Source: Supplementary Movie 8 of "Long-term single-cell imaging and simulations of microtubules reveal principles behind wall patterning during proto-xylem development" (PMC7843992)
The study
The authors use Arabidopsis seedlings in which dexamethasone activates the regulator VND7, so that epidermal hypocotyl cells turn into proto-xylem-like cells. They combine live imaging with simulations to study how cortical microtubules become arranged into bands separated by gaps.

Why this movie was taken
It is one of several close-up examples of microtubules and nucleation complexes in induced cells. The cell expresses mCHERRY-TUA5 (microtubules, magenta, left panel) and GCP3-GFP (a gamma-tubulin complex protein marking nucleation complexes, green, middle panel); the right panel is the merge. Imaging was by spinning disc microscopy. Lines drawn by the authors (grey, at times yellow) mark microtubules of interest, and an arrowhead marks a GCP3 focus of interest; these are annotations, not signal. The printed clock runs from 0 to 120 s over 25 frames, so about 5 s apart. The length of the white scale bar is not stated for this movie.

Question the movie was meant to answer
How do individual microtubules in and near a gap behave over two minutes, how do they interact with one another, and what do the GCP3 foci do meanwhile?

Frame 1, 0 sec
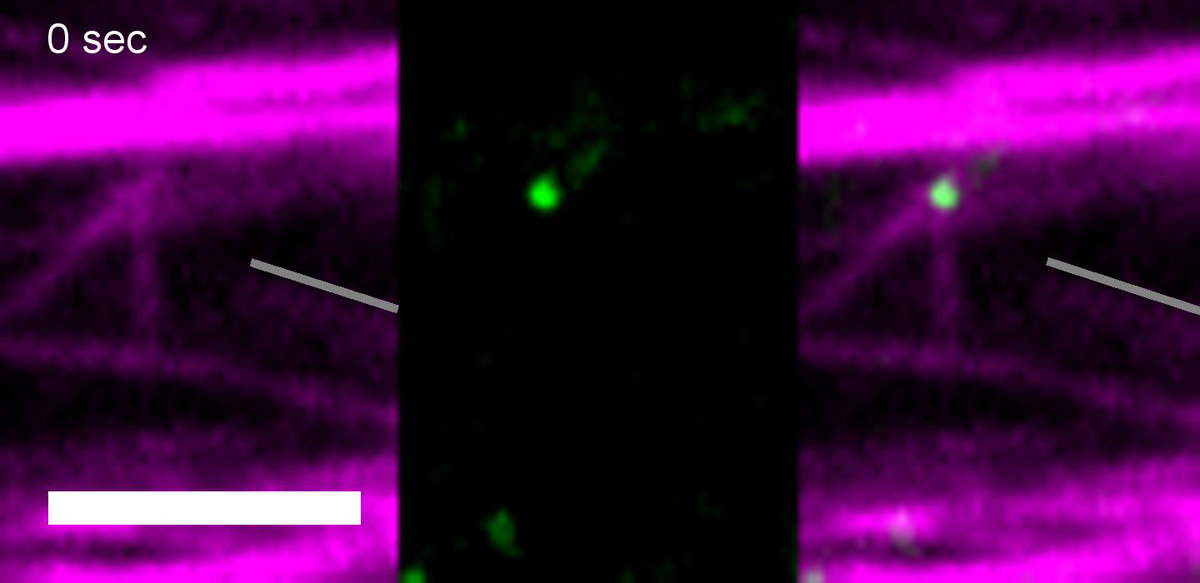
The cortex of this induced hypocotyl cell is being sorted into microtubule bands, which in proto-xylem guide cellulose synthase and so template the ribs of secondary wall, separated by gaps that stay thinly walled. Cortical microtubules have no centrosome. Gamma-tubulin complexes containing GCP3 nucleate them, mostly from the sides of existing microtubules, either at a branch angle or in parallel. Plus ends then grow, pause or shrink, while freed minus ends can shorten slowly. Because nucleation follows the lattice, dense bands should reinforce themselves, and gap microtubules must be lost or drawn into bands. The movie tests how that plays out for individual polymers.

At the start, banding is already well advanced: mCHERRY-TUA5 is concentrated in two thick bundles flanking a sparse gap. The gap is not empty. A faint, probably single or few-polymer microtubule runs roughly along it, bending toward the lower band, and two others, one oblique and one steep, converge just beneath the upper band. A strong GCP3 focus sits at that convergence, so one or both may have been nucleated there, though a single frame cannot show growth or polarity. Weaker GCP3 signal lies along the bands. The authors' line is drawn beside a still fainter strand of tubulin that reaches part-way into the gap, on the side of the line nearer the lower band.

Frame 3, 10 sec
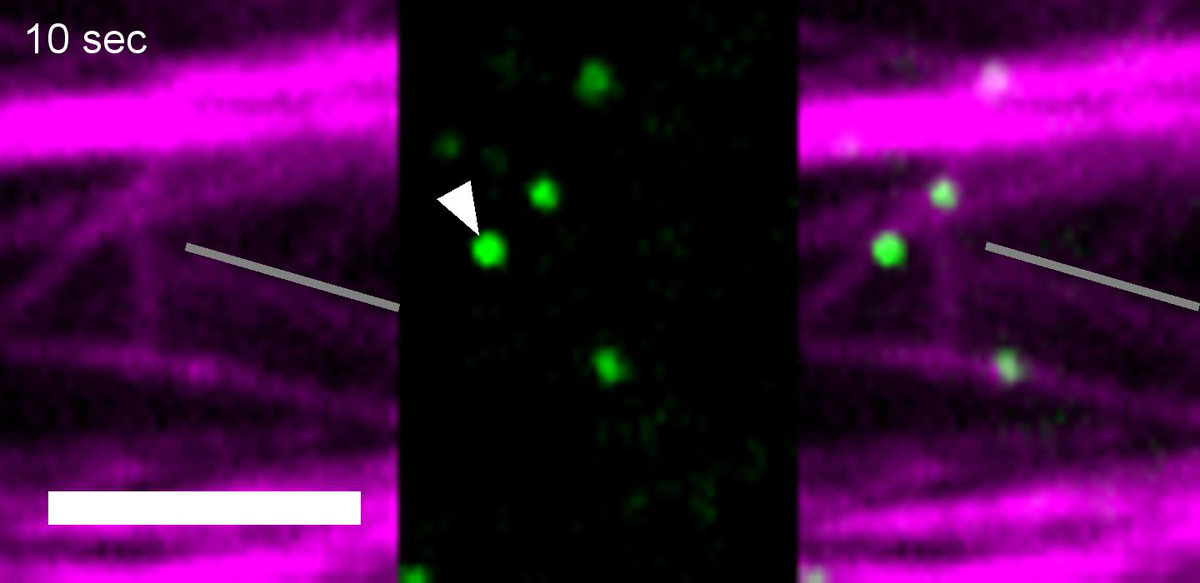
Nucleation complexes are being recruited onto the sparse gap microtubules themselves, not only onto the dense bands. Two GCP3 foci appear at 5 s, the arrowheaded one on the oblique microtubule below the upper band and one on the microtubule running along the gap, and a third appears on the upper band at 10 s; the lower band's weak focus is already lost by 5 s. Neighbouring frames share an exposure, so a focus at half strength, like the arrowheaded one at 5 s, has just arrived rather than being built up slowly. The original focus at the convergence stays put, as expected of a complex held on the lattice. No daughter microtubule is yet clear at the new foci. Docking need not lead to nucleation: in Arabidopsis cotyledon cells, complexes that did not nucleate stayed about 14 s on average, with wide spread (PMC8211667).

Meanwhile the long microtubule that the authors' line marks grows across the gap toward the oblique one, and its faint tubulin advances with the line, so this is probably a plus end. The arrowheaded complex docked before that tip arrived, so contact did not trigger its recruitment.

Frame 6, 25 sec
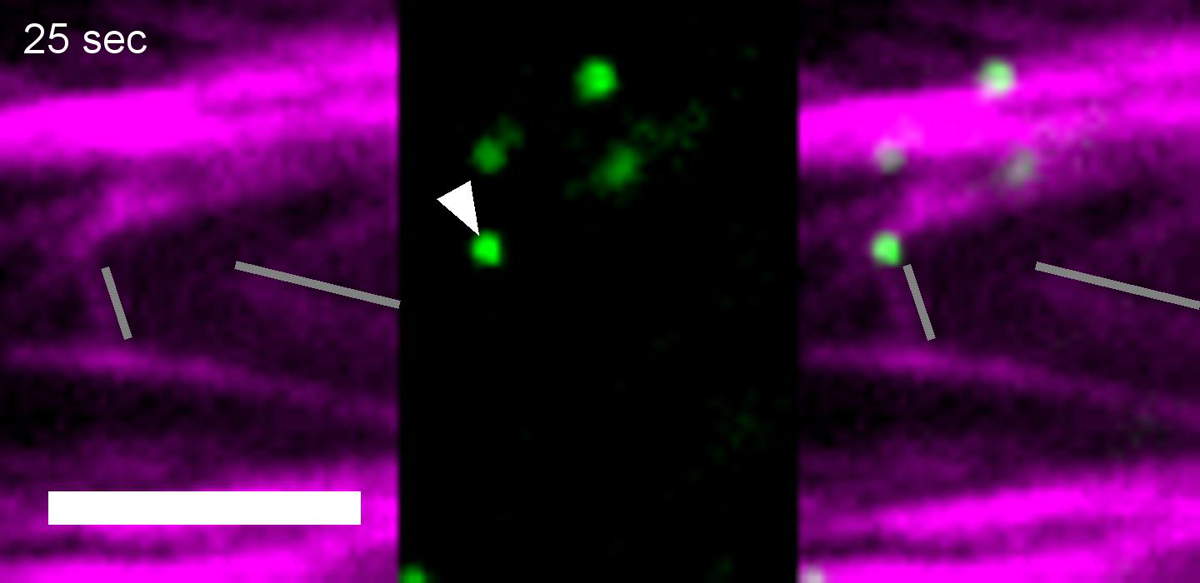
The gap is losing polymer while probably gaining one new microtubule. The steep microtubule below the upper band fades by 15 s and is undetectable by 20 s. The long microtubule advances until 15 s and then nearly stalls. At 20 s, its tubulin beyond the site ticked by the authors dims along the whole distal stretch while the rest stays bright, and by 25 s that stretch has left its track, with the remaining end at the tick. The authors read this as severing. The faint signal fits a cut that frees the distal piece, but a catastrophe that shrank to this point within one frame interval would look similar.

The arrowheaded complex persists and has probably nucleated: at 25 s the authors mark a short, steep microtubule leading away from it toward the microtubule along the gap, a branch off the oblique mother. The marked line is close in length to the lost distal stretch, so a contribution from that piece is also possible. The mother's segment beyond the focus is no longer visible.

GCP3 on the gap-running microtubule is gone by 20 s with no daughter seen, consistent with unproductive docking. The convergence focus, which had stayed put, is lost abruptly by 25 s, after the steep microtubule vanished. The upper-band focus persists.

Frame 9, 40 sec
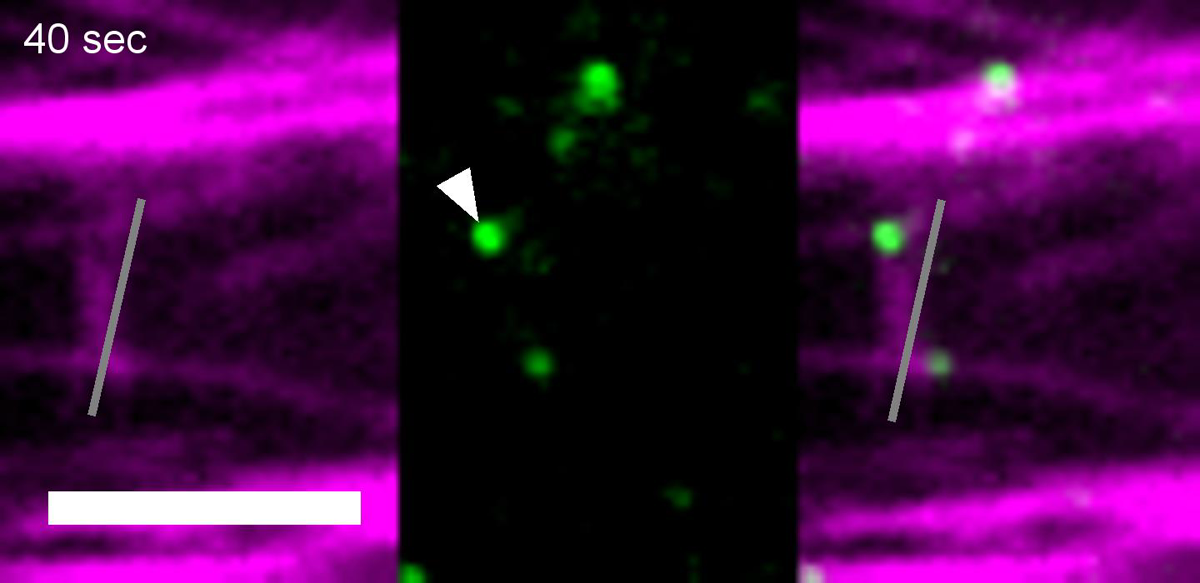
A second polymer has probably joined the branch that leads from the arrowheaded complex. The branch reaches the gap-running microtubule by 30 s and gains little by 35 s, while its tubulin strengthens steadily, to about twice its 25 s level by 40 s, as expected if two microtubules overlap. At 40 s the authors' line changes character: it is more than twice as long, tilts the other way, and runs from above the GCP3 focus to beyond the gap-running microtubule. In their reading, the severed microtubule has flipped onto the new one to form an antiparallel bundle. The flip itself is not resolved here, and the line is about 2.5 times as long as the stretch cut off by 25 s, so that piece would have had to regrow. Growth of the branch or mother could also add tubulin.

GCP3 stays bright at the branch's upper end, probably capping its minus end. The mother itself has faded by 40 s. A GCP3 focus seen beside the crossing at 35-40 s is the same brief visit in both frames, with no daughter apparent.

The long microtubule's remaining part retreats slowly until 30 s, then quickly, and is unmarked by 40 s. This is depolymerisation from its exposed, probably plus, end, as known after severing elsewhere in Arabidopsis (PMC10095862).

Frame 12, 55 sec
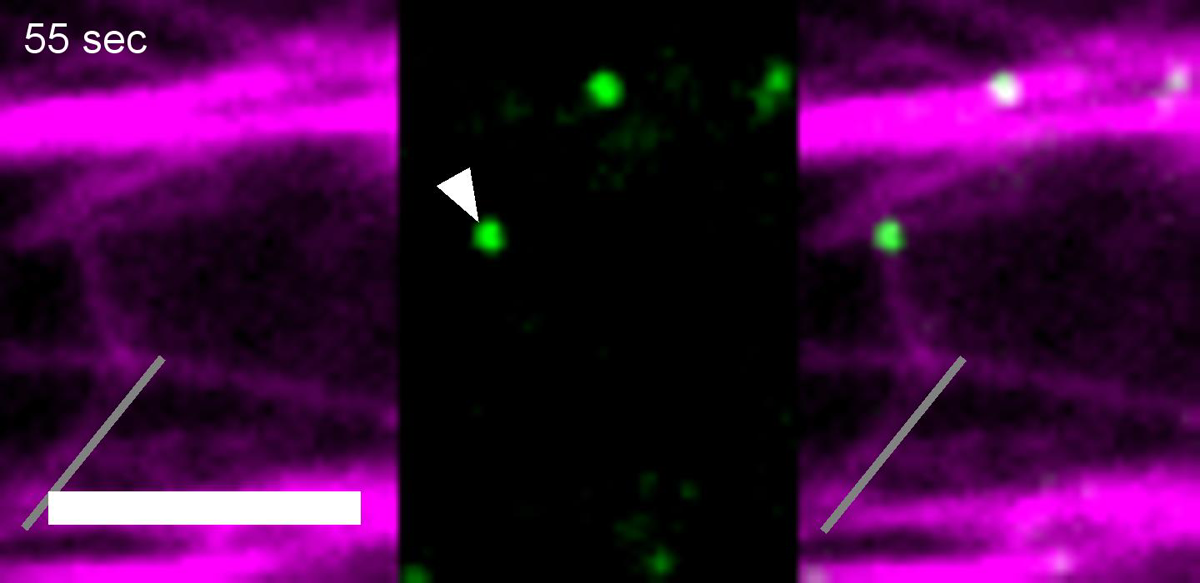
One microtubule is probably being transported along the branch toward the lower band. Between 40 and 50 s both ends of the microtubule marked by the authors move that way: the upper end leaves the level of the GCP3 focus, and the lower end passes the gap-running microtubule to the band's edge. From 45 to 50 s its length is unchanged. In step, the brightest tubulin moves from mid-branch down to the crossing, the upper part of the branch thins, and faint tubulin appears beyond the crossing. A single growing plus end would not carry its upper end along. Sliding, which the authors infer along an antiparallel partner, fits best, although fast treadmilling would look similar and no motor is labelled. By 55 s the lower end is nearly still and the marked length has fallen by about 15%, so transport is giving way to shortening.

GCP3 stays at the branch's upper end, where tubulin still links it to the crossing, so the capped branch remains in place while its partner moves. The sharp bend at the crossing is then where the two polymers diverge. The brief crossover focus is gone by 45 s.

The oblique mother is clear again by 50 s. Its earlier fading may have been partly focal drift. A faint strand deeper in the gap disappears, while the upper band gains another GCP3 focus.

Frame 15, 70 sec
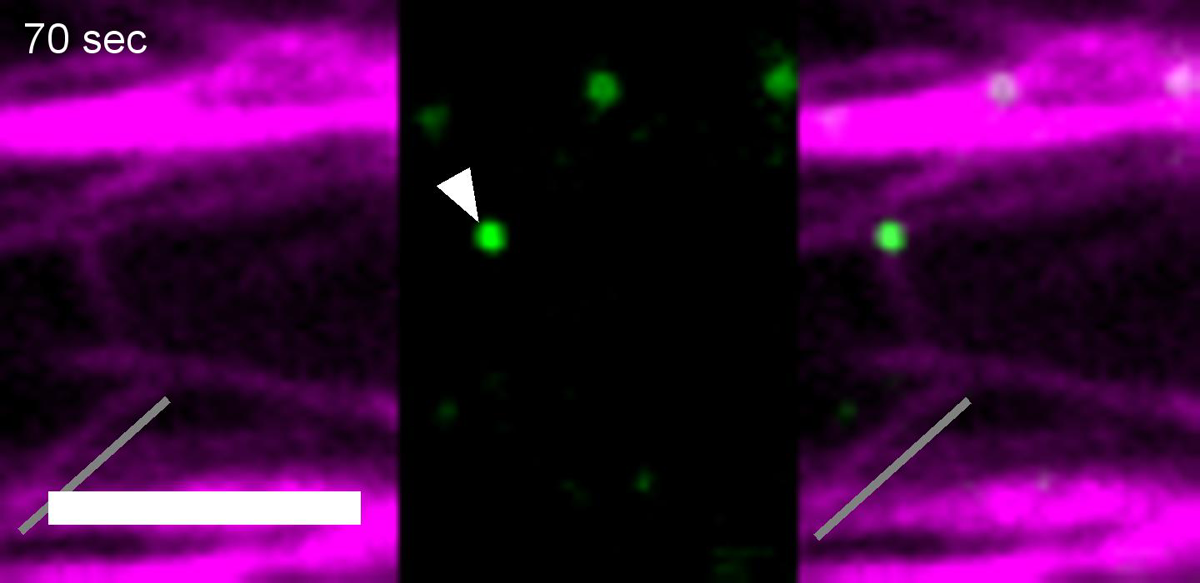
The branch and the transported microtubule have now come apart. The marked microtubule lies wholly on the lower-band side of the gap-running one by 65 s; its lower end holds at the lower band while it swings toward band orientation, its angle to the bands falling from about 51 to 42 degrees. The branch that stays behind is fainter and even along its length at 60 s, about what one polymer should give, and then loses its lower part, so that by 70 s it no longer clearly reaches the gap-running microtubule. Its capped upper end stays attached, so this is shrinkage from the free, probably plus, end. Separation of two overlapped polymers explains this without a cut at the crossover. Katanin does sever at crossovers elsewhere, so a cut cannot be excluded, but none is resolved.

The authors' line shortens slightly from its upper end between 60 and 65 s. If the piece lies antiparallel to the branch, as they propose, that end would be a plus end; polarity is not visible here. The swing may come from crosslinking to neighbours or from lateral forces.

The arrowheaded complex stays bright, so capping outlasts the overlap. On the upper band, one GCP3 focus pays a brief visit at 60-65 s, and the long-lived one starts to be lost at 70 s while another persists near it, showing continued turnover there.

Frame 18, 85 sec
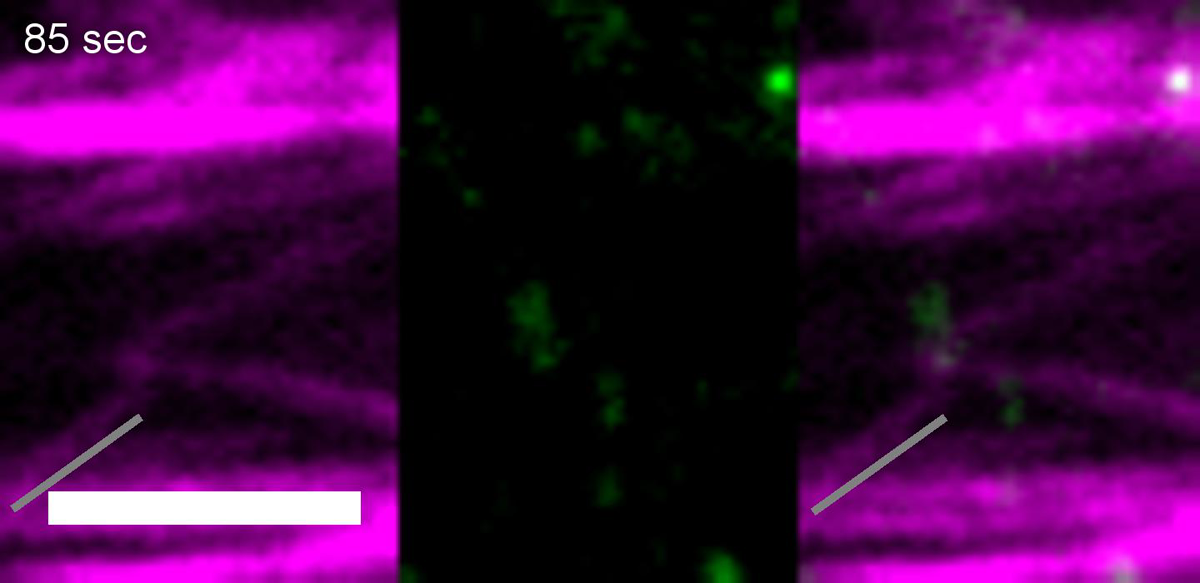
The capped branch has depolymerised, and its nucleation complex has then let go. The stub is undetectable by 75 s, yet the arrowheaded GCP3 focus is still bright; it has left by 85 s, its half-strength appearance at 80 s being the shared exposure of an abrupt loss. That order fits complete shrinkage of the daughter back to its cap, followed within about 10 s by release of the complex. So sudden a disappearance is unlike gradual bleaching, although focal drift could still contribute.

The transported microtubule survives separately. It tilts a little more toward band orientation, mostly by 75 s, and the authors' line shortens in steps from its upper end while its lower end stays near the band. This is continued depolymerisation from one end. Whether that end is a shrinking plus end, as an antiparallel arrangement would predict, or an uncapped minus end cannot be told without a plus-end marker.

A faint oblique microtubule becomes visible by 80-85 s, running from the gap-running one toward the upper band. Its origin is unclear: the GCP3 signal near its lower end is a diffuse patch from a single exposure, perhaps out of focus, rather than a docked point. On the upper band, one focus disappears by 75 s while another persists and brightens.

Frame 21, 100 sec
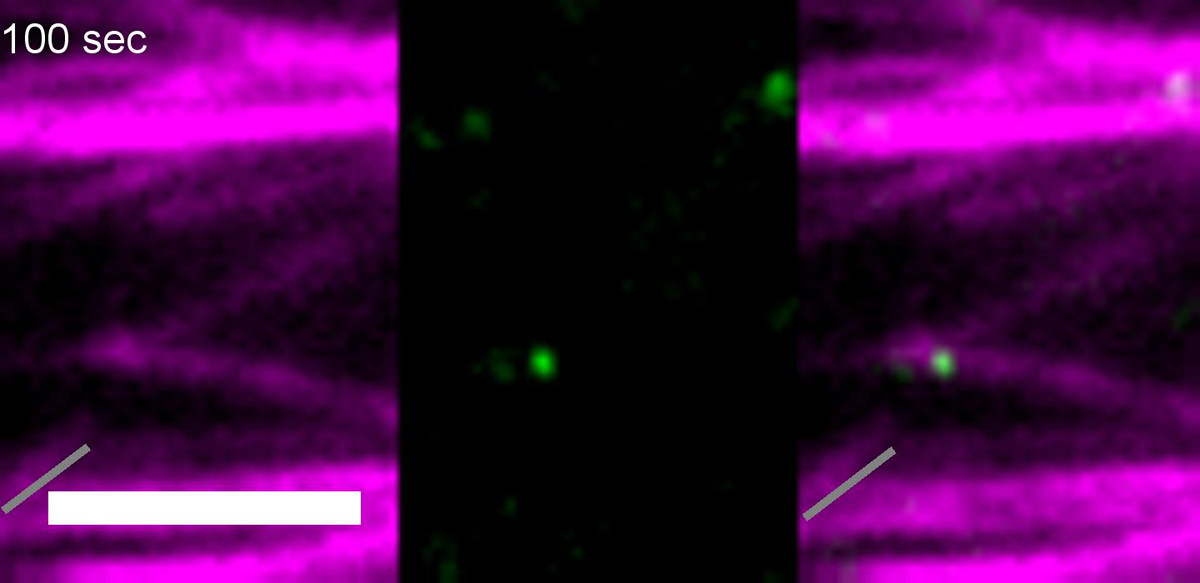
The transported microtubule keeps losing polymer from its upper end, while nucleation machinery returns to the gap-running microtubule. The authors' line shortens by about a third, mostly by 95 s, and the faint tubulin that still led from it toward the gap-running microtubule is gone by then. Its lower end holds at the lower band until 95 s, and at 100 s the marked segment shifts slightly toward the band. That small step could be growth at the lower end, or a little more sliding.

A compact GCP3 focus appears on the gap-running microtubule at 95 s, close to its junction with the oblique one, and holds its position at 100 s, as expected of a docked complex. The oblique microtubule was already visible before this, so this docking probably did not nucleate it, although the earlier diffuse patch reached the same spot. No new daughter is clear.

Elsewhere, a brief GCP3 focus on the lower band is gone by 95 s, and the upper band's persistent focus dims but stays.

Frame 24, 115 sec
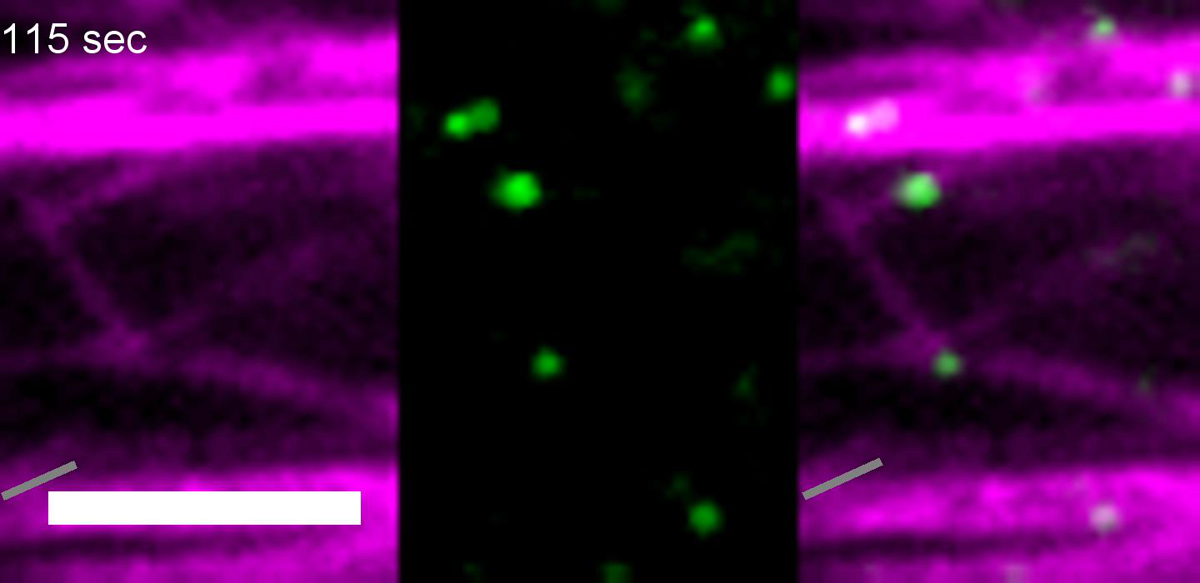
The complex that docked on the gap-running microtubule at 95 s has probably become productive. At 105 s a faint, steep microtubule emerges beside it; by 110 s it is clear and longer, and by 115 s it reaches the oblique microtubule below the upper band. GCP3 stays at its base, as expected of a capped minus end with the plus end growing away. The focus sits slightly off the apparent junction but close to the new microtubule's line extended backward, so the assignment is likely without being certain. The delay of about 10 s after docking is ordinary for plant nucleation complexes, which took about 21 s on average, with wide spread, in cotyledon cells (PMC8211667). Gap microtubules thus still seed new ones across the gap, opposing its clearance.

A second complex docks on or beside the oblique microtubule at 110 s and holds at 115 s. It appeared before the new tip arrived and away from the contact site, so contact probably did not recruit it. Both bands also gain GCP3 foci.

The marked segment holds until 110 s, then shortens by about a quarter and tilts closer to band orientation, consistent with further loss and alignment; its lower end now lies at the edge of the view, so its true length is uncertain. The older oblique microtubule toward the upper band fades.

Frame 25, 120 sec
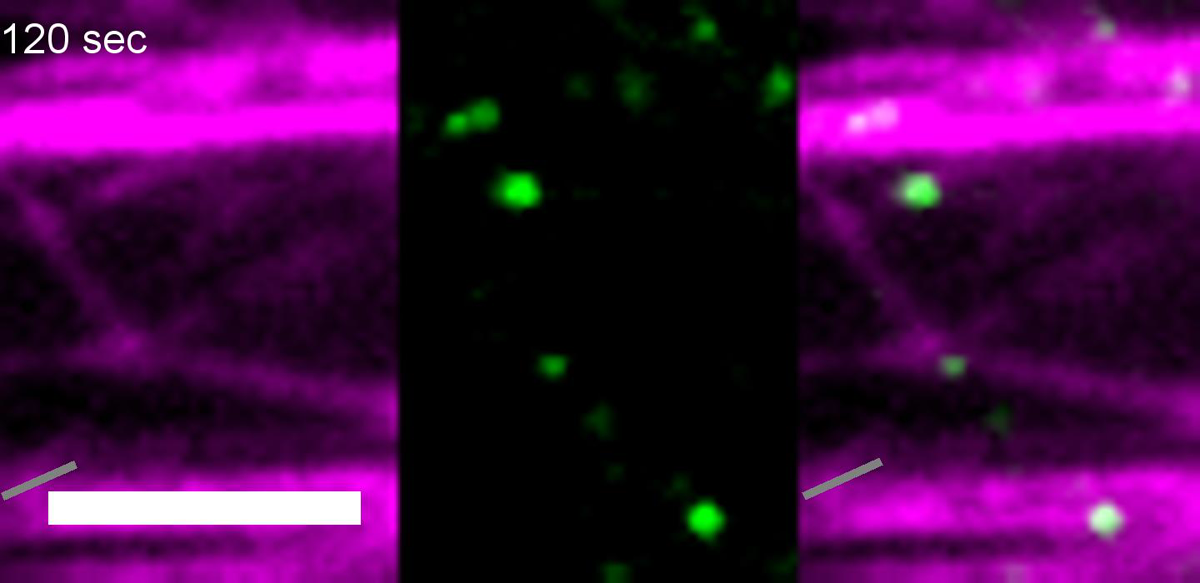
The new microtubule from the gap-running one probably keeps growing. At 115 s it ended about where it met the oblique microtubule, and by 120 s a faint continuation runs past that contact toward the upper band. This suggests crossing rather than catastrophe, as expected at a steep angle. GCP3 remains near its base, slightly displaced and dimmer, still consistent with a capped minus end.

The oblique microtubule fades between this contact and the bright GCP3 focus docked on or beside it, while the part nearer the upper band persists. Shrinkage or a cut at the contact could explain the loss, but so could focal drift. No daughter is visible at that focus.

The new GCP3 focus on the lower band holds, and a weak focus appears where no microtubule is discernible. The marked segment is unchanged in this last interval, its lower end at the edge of the view. Over two minutes, the gap both loses polymer and seeds replacements: it is a dynamic zone, with no net clearance evident here.

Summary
Cortical microtubules in this induced cell are nucleated by GCP3-containing complexes docked on existing polymers; growth, shrinkage, probable severing and probable transport then decide where they end up. Two dense bands flank a sparse gap throughout. Early on, the gap loses a steep microtubule by 20 s, and a long microtubule growing across it loses its distal stretch between 15 and 25 s, severed in the authors' reading; the rest retreats by 40 s. A complex docked at 5 s on an oblique microtubule probably nucleates a branch by 25 s. The branch's tubulin about doubles by 40 s, and a microtubule overlapping it then shifts toward the lower band at 40-50 s, both its ends moving. The authors take this to be the severed piece sliding along the branch in antiparallel orientation. The two come apart by 60-65 s: the capped branch vanishes by 75 s and its complex by 85 s, while the transported piece tilts toward band orientation and shortens. A complex docked on the gap-running microtubule at 95 s probably seeds a replacement from 105 s. The gap thus turns over, with no clear net clearance.

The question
The movie answers this partly. Gap microtubules appear, cross, overlap, slide, reorient and disappear within tens of seconds, while one running along the gap persists (0-120 s). Their interaction is not only collision: one appears to move along another and leave it (40-65 s). GCP3 foci dock on gap microtubules as well as bands; several stay for about one exposure without a visible daughter (35-40 s), while two probably nucleate (25 and 105-115 s), staying near the presumed minus ends. The long microtubule is faint but measurable. Its severing, the flip onto the branch and the antiparallel polarity are the authors' reading; no flip is captured, katanin and motors are unlabelled, and the moving piece is longer than the stretch cut off.

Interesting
The arrowheaded complex outlasted its daughter by about 10 s: the stub was gone by 75 s, the focus by 85 s, and it left abruptly. Complexes may stay docked briefly after their polymer is lost. Confidence is moderate, given frames that share exposures and possible focal drift. Many such events, imaged with a plus-end marker, would test it.

A piece that slid toward the lower band also turned toward band orientation (55-115 s). Transport could let bands capture gap polymer instead of only destroying it. The motion of both ends and the tilt are clear, their cause is not: sliding motors, crosslinkers or fast treadmilling could contribute. A photobleached mark on such a piece would separate sliding from treadmilling, and EB1 would give its polarity; katanin and MAP65 mutants would test the supply and the crosslinking.

The gap-running microtubule recruited complexes at about 5, 35 and 95 s, the later two near crossings or junctions, and only the last probably nucleated. A surviving gap microtubule may be a local seeding hub that slows clearance. Confidence is low with so few events. Comparing docking per microtubule length at and away from crossovers would test it.

